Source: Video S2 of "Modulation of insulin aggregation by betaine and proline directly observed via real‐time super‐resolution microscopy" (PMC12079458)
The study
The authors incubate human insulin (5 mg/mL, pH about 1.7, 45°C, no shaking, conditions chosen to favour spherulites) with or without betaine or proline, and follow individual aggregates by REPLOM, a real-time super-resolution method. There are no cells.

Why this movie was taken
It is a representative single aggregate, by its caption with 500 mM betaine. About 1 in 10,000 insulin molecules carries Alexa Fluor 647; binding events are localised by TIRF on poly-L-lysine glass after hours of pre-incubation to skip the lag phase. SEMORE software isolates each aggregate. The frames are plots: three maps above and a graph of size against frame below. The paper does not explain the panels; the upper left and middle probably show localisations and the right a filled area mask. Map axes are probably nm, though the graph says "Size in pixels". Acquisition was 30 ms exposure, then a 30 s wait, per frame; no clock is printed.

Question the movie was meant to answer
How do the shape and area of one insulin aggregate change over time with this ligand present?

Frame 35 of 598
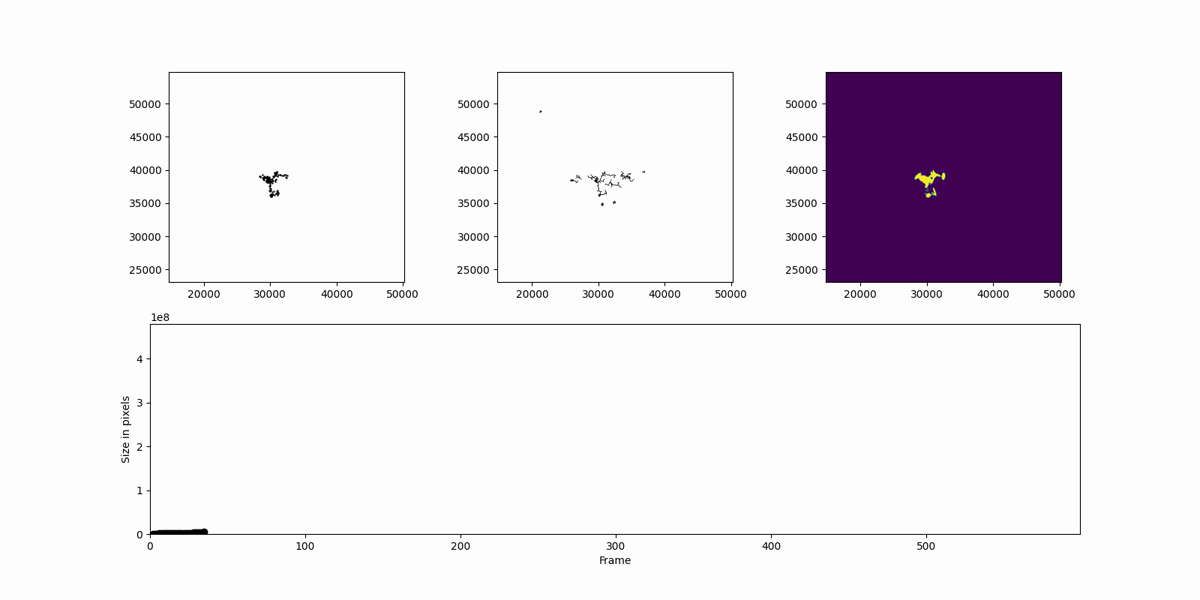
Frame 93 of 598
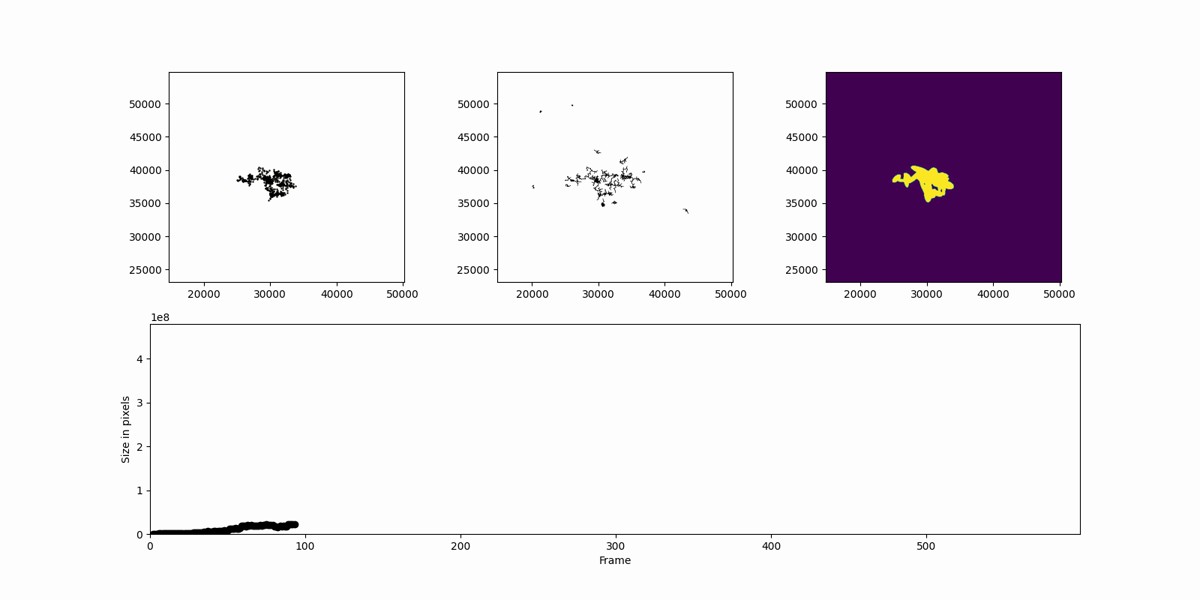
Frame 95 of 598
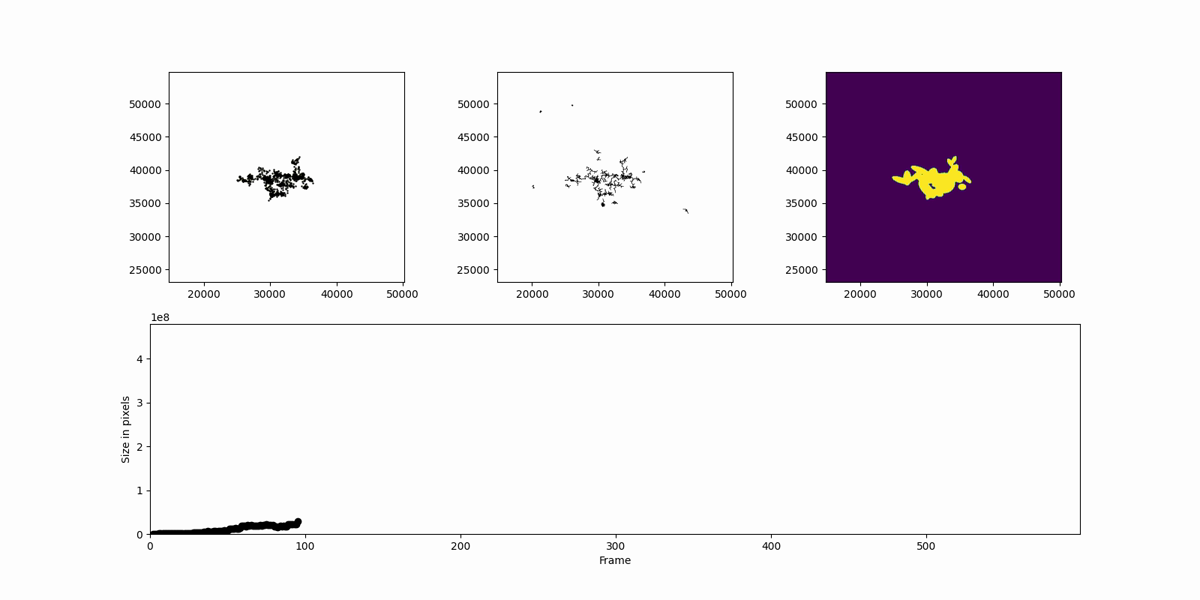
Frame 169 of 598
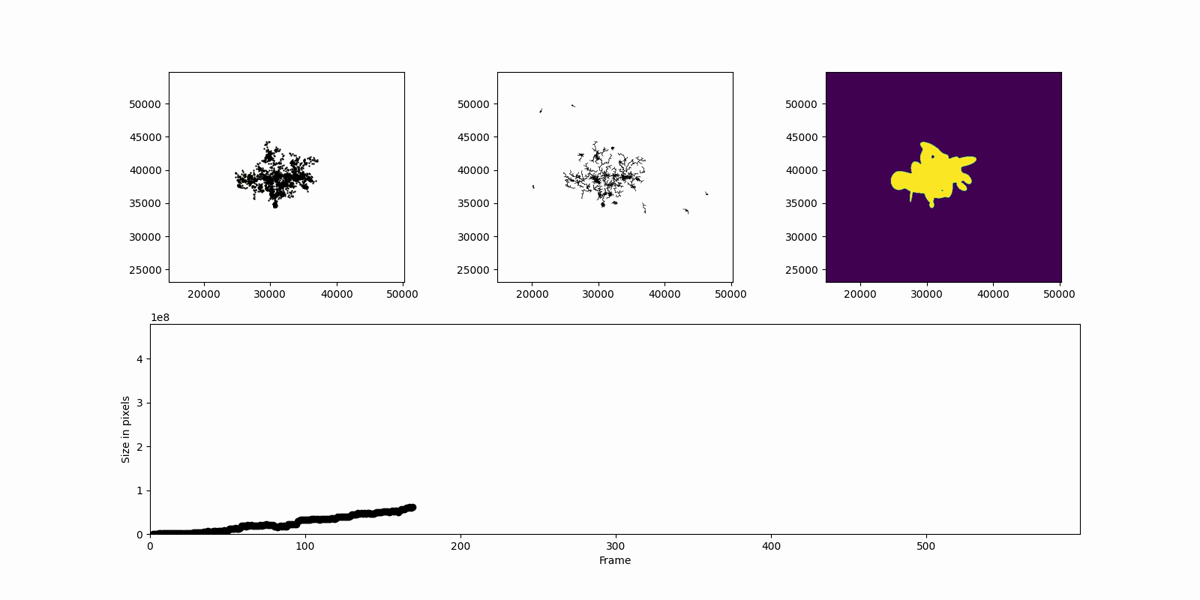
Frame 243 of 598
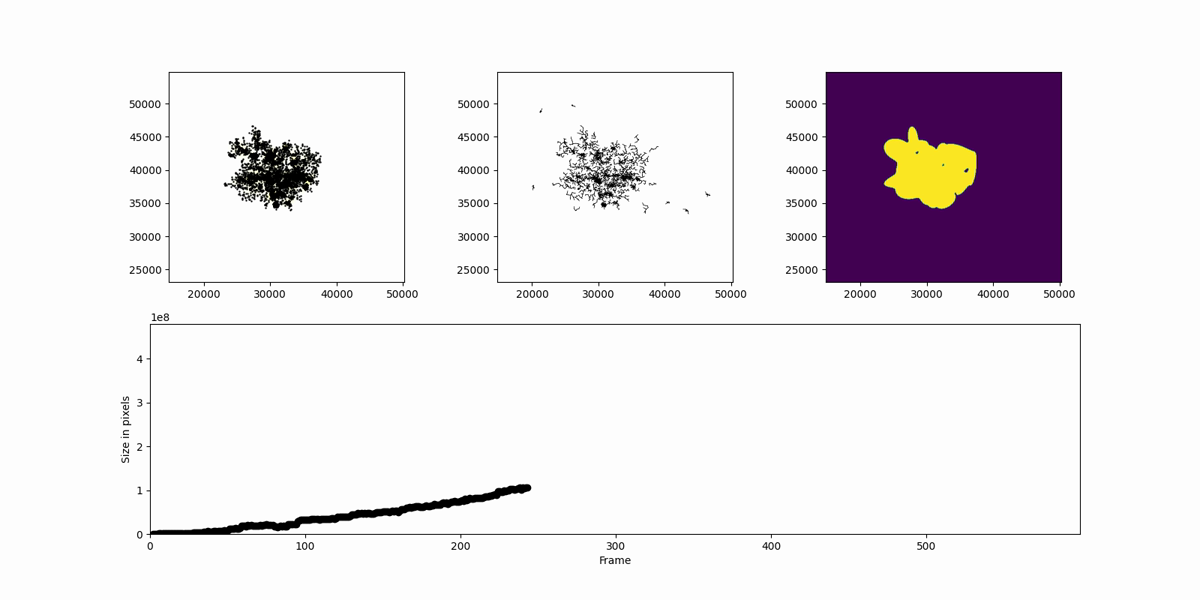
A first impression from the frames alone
The early footprint appears within minutes, then holds for over an hour while insulin fills it in, before a true outward front starts. At frame 5 the middle map shows little beyond the core. By frame 21 its localisations already span about 9 µm by 5 µm, and by frame 35 about 11–12 µm in width (my reading of the axes, taken as nm). That is essentially the counted width at frame 169 (about 12 µm). The counted body then widens only from about 11 µm (frame 95) to 14–15 µm (frame 243), but reaches about 23 µm by frame 391, so the width gains about three times faster in the second period. The near-constant gain of equivalent radius from frame 169 onward therefore joins two processes, gap filling and then front advance, and does not reflect one attachment-limited front throughout. A spread of several µm in about 8 minutes is roughly ten times faster per side than the later mask edge (about 1.6 µm per 37 min). Inference: a thin fibril network formed during pre-incubation, or one settling on the glass, was being decorated. Scattered seeds are the alternative. The middle map may be pre-selected for this aggregate, and sparse labelling hides the true start.

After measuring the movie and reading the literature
Early insulin aggregate: near-fixed length, thickening sideways
In one recorded insulin aggregate, the mapped spots span about 11 µm along one axis by 14 minutes and that length then changes little for about 70 minutes. Meanwhile the aggregate widens sideways, and the plotted early area lags because only the largest linked group of spots is counted.

This report covers one aggregate. The tests that would settle the cause, raw coordinates with background and an amyloid-dye image before recording, cannot be run on these frames. Two parts of the finding came out against it: the whole footprint does not hold, and filling is not finished before the front begins.

What is seen concerns one axis. Mapped sites span 9 µm by frame 21 and 11 µm by frame 28, then 11-12.4 µm until frame 169, about 70 min. New localisations keep nearly the same spread along that axis throughout. Arrival time and distance are unrelated along the long axis (rho 0.06, n=250 independent events) but related along the short axis (rho 0.22), which roughly doubles. The enclosed area almost triples. From about frame 225 the long axis advances about four times faster. Near-fixed is the right word: the test would usually miss lengthening of 20%. With the strictest thinning the short-axis result weakens too.

The early spread is less certain. Positions up to frame 28 look like a random sample of those up to frame 70 and show no outward order. But the first three or four events are clustered, and a burst of elongation over by frame 15 would usually escape the test. I therefore favour a thin elongated body or row of small aggregates, present or completed within 10-14 min, without deciding between one fibril body and several docked seeds. Long pre-incubation and chain-like small aggregates in Figure 2 make either plausible; neither is tested.

The firmest result is about measurement. At frame 28 the counted mask is 2.6 µm wide while the sites span 11 µm, and near frame 94 it jumps by about 40%. The counted width equals the largest touching tree of spots in 141 of 155 frames, as expected from the group's earlier method of keeping the largest group under a 400 nm cut. Early area growth here largely records patches becoming linked. The later constant gain in radius needs no hand-over from filling to front: height grew first and width caught up.

Of two other movies, the small betaine aggregate shows a shorter hold that fails over a longer window; the proline spherulite lengthens steadily.

All five source figures and the supplement text show none of this. A linear start followed by branching is already known for insulin spherulites (PMC9392779). What is left is a modest variant in one movie captioned isotropic, and a caution about early area rates.

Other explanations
1. Separate seeds or oligomers docked in a row that grew together, about 25% (the other part of the 60%). For: early sites are separate clumps; SEMORE reads anisotropic insulin aggregates as consistent with multiple nucleation sites; sudden deposition of smaller structures is mentioned in 2022; chain-like small aggregates in Figure 2. Against: nothing decisive. Not separable from one fibril body here.

2. Rapid real elongation within the first minutes, then branching (the authors' R1 then R2), about 25%. For: the cluster is only 2 µm long at frame 10; earliest events tight (p=0.013-0.041); the test cannot exclude a burst done by frame 15 (power 18-46%). Against: no outward order to frame 28 (n=23), and it would have to nearly stop for an hour.

3. Background spots on the glass later swallowed, about 8%. For: Figure 3 raw maps show scattered points around aggregates. Against: at frame 28 one isolated far spot in about 1,100 µm2 versus several sites in a 34 µm2 hull. Untestable here: unselected points and isolated singletons appear not to be drawn.

4. Drift, or a body settling into the TIRF field, about 7%. Drift correction is stated. Settling could also give sideways widening and cannot be tested without depth.

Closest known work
Nearest, opened: PMC9392779, REPLOM of insulin spherulites. Same: anisotropic spherulites begin linear, then branch sideways and outward, with two rates; the 400 nm tree cut explains the late counted area. Differs: there a dense linear core forms first; left as new is a sparse axis near full length by about 14 min that then barely lengthens, in a movie captioned isotropic, and the measured lag of counted area behind mapped sites.

PMC10897458 (opened), SEMORE. Same: elongated aggregates consistent with multiple nucleation sites; MST description. Differs: no near-fixed early axis in the passages read.

PMC12347091 (opened by keyword): insulin in the lag phase by SEM; pseudo-filament network on aggregates, fibrils forming on pre-existing surfaces. Same: a scaffold before fibrils. Differs: fixed time points, no single-aggregate tracking.

PMC10288637 and PMC11789549 (not opened; abstracts): secondary nucleation on Abeta42 fibrils; rods branching to spherulites in metal-organic frameworks.

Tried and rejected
Whole-footprint hold: rejected. Fill completed before front: rejected. Static through frame 243: rejected on both axes (p<=0.007). Elongation spread over frames 5-28: disfavoured; burst by frame 15: not excluded. Strict zero long-axis growth: not provable, 26% power at 20% growth. Steady radial growth from a point: fails on the long axis (BIC gain 71), less clearly on the short axis (gain 20). Repeated localisation of one fluorophore: strict declumping leaves 32 events over frames 28-170; the long axis is still not time-ordered (rho -0.13, p=0.48) and the short axis still is (rho 0.44, p=0.012), though its permutation test is then not significant (p=0.064-0.117). Not testable: true background, depth, pre-recording state, betaine effect.

